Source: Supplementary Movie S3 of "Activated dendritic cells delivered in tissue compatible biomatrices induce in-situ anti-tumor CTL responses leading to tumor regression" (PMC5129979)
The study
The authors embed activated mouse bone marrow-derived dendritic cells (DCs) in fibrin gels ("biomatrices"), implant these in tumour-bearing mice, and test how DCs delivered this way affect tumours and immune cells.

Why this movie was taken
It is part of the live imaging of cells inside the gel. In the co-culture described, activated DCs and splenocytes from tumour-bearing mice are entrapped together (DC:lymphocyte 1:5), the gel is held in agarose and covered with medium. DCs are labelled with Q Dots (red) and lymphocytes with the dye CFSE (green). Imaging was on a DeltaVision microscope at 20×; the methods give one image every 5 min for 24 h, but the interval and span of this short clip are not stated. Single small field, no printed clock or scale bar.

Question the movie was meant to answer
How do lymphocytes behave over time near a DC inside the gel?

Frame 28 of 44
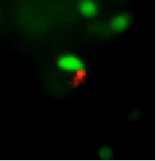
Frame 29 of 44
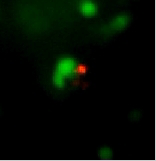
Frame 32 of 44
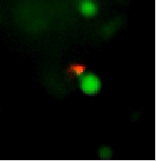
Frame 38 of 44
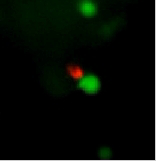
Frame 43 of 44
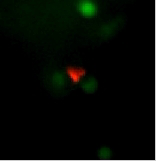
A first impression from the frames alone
The lymphocyte loses label first, then appears to split while attempting another passage. Seen: the round body dims from about frame 37, develops a taper in frame 40, sends a broad extension beneath the DC in frame 41, and by frame 43 is two small dim bodies on opposite sides with no visible link. The brightest distant lymphocyte stays bright. The geometry resembles the earlier dumbbell of frame 13, but this time both parts persist apart in the last image. Known: lymphocytes lacking DOCK8 can shatter when migrating through confined space, and membrane rupture releases soluble labelled protein. Inference: a leaking cell may have tried one more squeeze and been severed at the neck. Dimming began before the split, so the split did not start the loss. Division explains two bodies but not the large combined loss. Part of the cell moving out of focus remains possible.

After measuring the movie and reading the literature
Lymphocyte dims, then becomes two faint bodies
One immune cell that had been circling a dendritic cell in a gel lost about three quarters of its visible green dye in about 35 minutes, starting while it was still a single round body, and ended as two faint bodies; leakage or death fits best, but a stretched cell partly out of the imaged depth remains nearly as possible.

What cannot be tested comes first. There is no viability dye, nuclear stain, z-stack or later frame, so neither death nor severing can be shown, and everything about the event rests on one cell.

A CFSE-labelled lymphocyte shuttles around one dendritic cell in a fibrin gel. Figure 5B uses the clip and calls it Movie S2; its stamps fit five minutes per frame. The figure ends at 155 min; the event occurs at 185-215 min and is not described.

The first reader saw correctly. Whenever the cell rests as a round body at the lower right of the DC, its brightness relative to a distant cell is constant (1.77-1.95, frames 22-25 and 32-36). It then falls steadily to 0.45 in frame 43 with both bodies counted, about 76%, while the reference falls 3%. The whole region loses 71%. About 39% is gone by frame 40, with the centre nearly fixed and the edges sharp. An arm appears in frame 41; the link is then 0.13 and 0.33 of the weaker peak, against 0.49-1.0 in earlier passages. The recovery to 0.33 means a bridge may persist.

Squeezing is weak as a trigger: earlier passages cost no measurable label and the loss starts at rest. Division should conserve dye. Leakage or death fits best (45%), and a live stretched cell partly outside the imaged depth is close behind (37%). 

Stationary cells give mixed help. One in each of the three movies loses most of its signal abruptly. Only the S3 cell does so in place: 20.6k to 4.1k in one frame, unchanged centre and width. The other two leave displaced remnants and may have moved.

Movie S3 supplies a caution. Its single cell, published in Figure 5C as dividing, forms bodies of 15.2k and 7.3k. They reconnect in frames 24-25, part in 26 and appear as one in 27-28. Its box falls from 29.9k to 15.8k over frames 18-29, but fading before the split is shared with its surroundings and is no evidence of a leak. Completed division is doubtful in that one cell; two touching daughters are not excluded. Two visible bodies are therefore no proof of severing here.

Migration-linked shattering is known in DOCK8-deficient T cells, and cytoplasmic dye loss is an established death readout, although covalent dye may remain. Figure S4 shows lymphocyte speed collapsing after about 4 h, without cell identity. This is an unreported episode of a known kind.

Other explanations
1) Live stretched cell partly outside the imaged depth, joined by an unseen bridge: about 37%. For: it repeatedly straddled the DC and recovered; in S3, bodies with link 0.00-0.05 in frames 20-22 are connected at moderate threshold in frames 24-25, apart in 26, one in 27-28; two stationary cells vanish with displaced remnants; link rises in frame 43. Against: 39% lost in place over frames 37-40 without blur.
2) Squeezing injury or cytothripsis-like shattering: about 9%. For: tight passages beforehand, weak link in frame 42. Against: no measurable loss through the passages to frame 36, loss starts at rest, no known DOCK8 defect.
3) Killing or uptake by the DC: about 5%. For: contact. Against: no visible green accumulation in the DC; not quantified.
4) Division: about 3%. Against: 71-76% of visible dye is lost. It could survive only if much of the dye left the imaged depth.
5) Bleaching or display scaling: about 1%; references fell 3% and 18%. Light damage as the cause of a leak stays open.

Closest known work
Nearest opened: PMC13314484 (DOCK8 review; passages opened): cytothripsis, a caspase-independent death of migrating DOCK8-deficient T cells with abnormal elongation. Same: a migrating lymphocyte may fail and come apart. Differs: loss here begins at rest, no known DOCK8 defect, death not shown. 
PMC5129979 (source, passages opened): same movie, reports motility and contact, not the late loss. 
PMC4820656 (passages opened): cytoplasmic dye as a death readout, with a covalent dye remaining after death; different cells. 
PMC10478007 (migration-induced shattering): tried, not available. PMC12384366 (membrane rupture in HeLa): abstract only. 
Left as new: only this one unreported episode in a DC gel, and the doubt it raises about one published division.

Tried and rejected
Rejected: bleaching or scaling; duplicate frames; squeezing as the start of the loss; two bodies as proof of severing (S3 bodies reconnect).
Went against my reading: link rises to 0.33 in frame 43; of 3 sudden losses in stationary cells only 1 is in place; S3's fading before its split is not specific, since its box already falls from 61.7k to 44.7k in frames 2-11 with fading neighbours, and other S3 cells fade too (e.g. site means 157 to 94 and 132 to 68). I therefore withdraw 'label loss first' for S3. 
Survey: 36 bright sites detected (8, 13, 15; not all separate or stationary cells); abrupt drops to 0.36, 0.08 and 0.20 in one step at one stationary cell per movie; other large steps are at mobile-cell, hazy or nearly empty sites and were not counted. 
S1's mobile cell left view in frames 39-42; may have left region or depth. A row profile placed off the distant cell is not used.

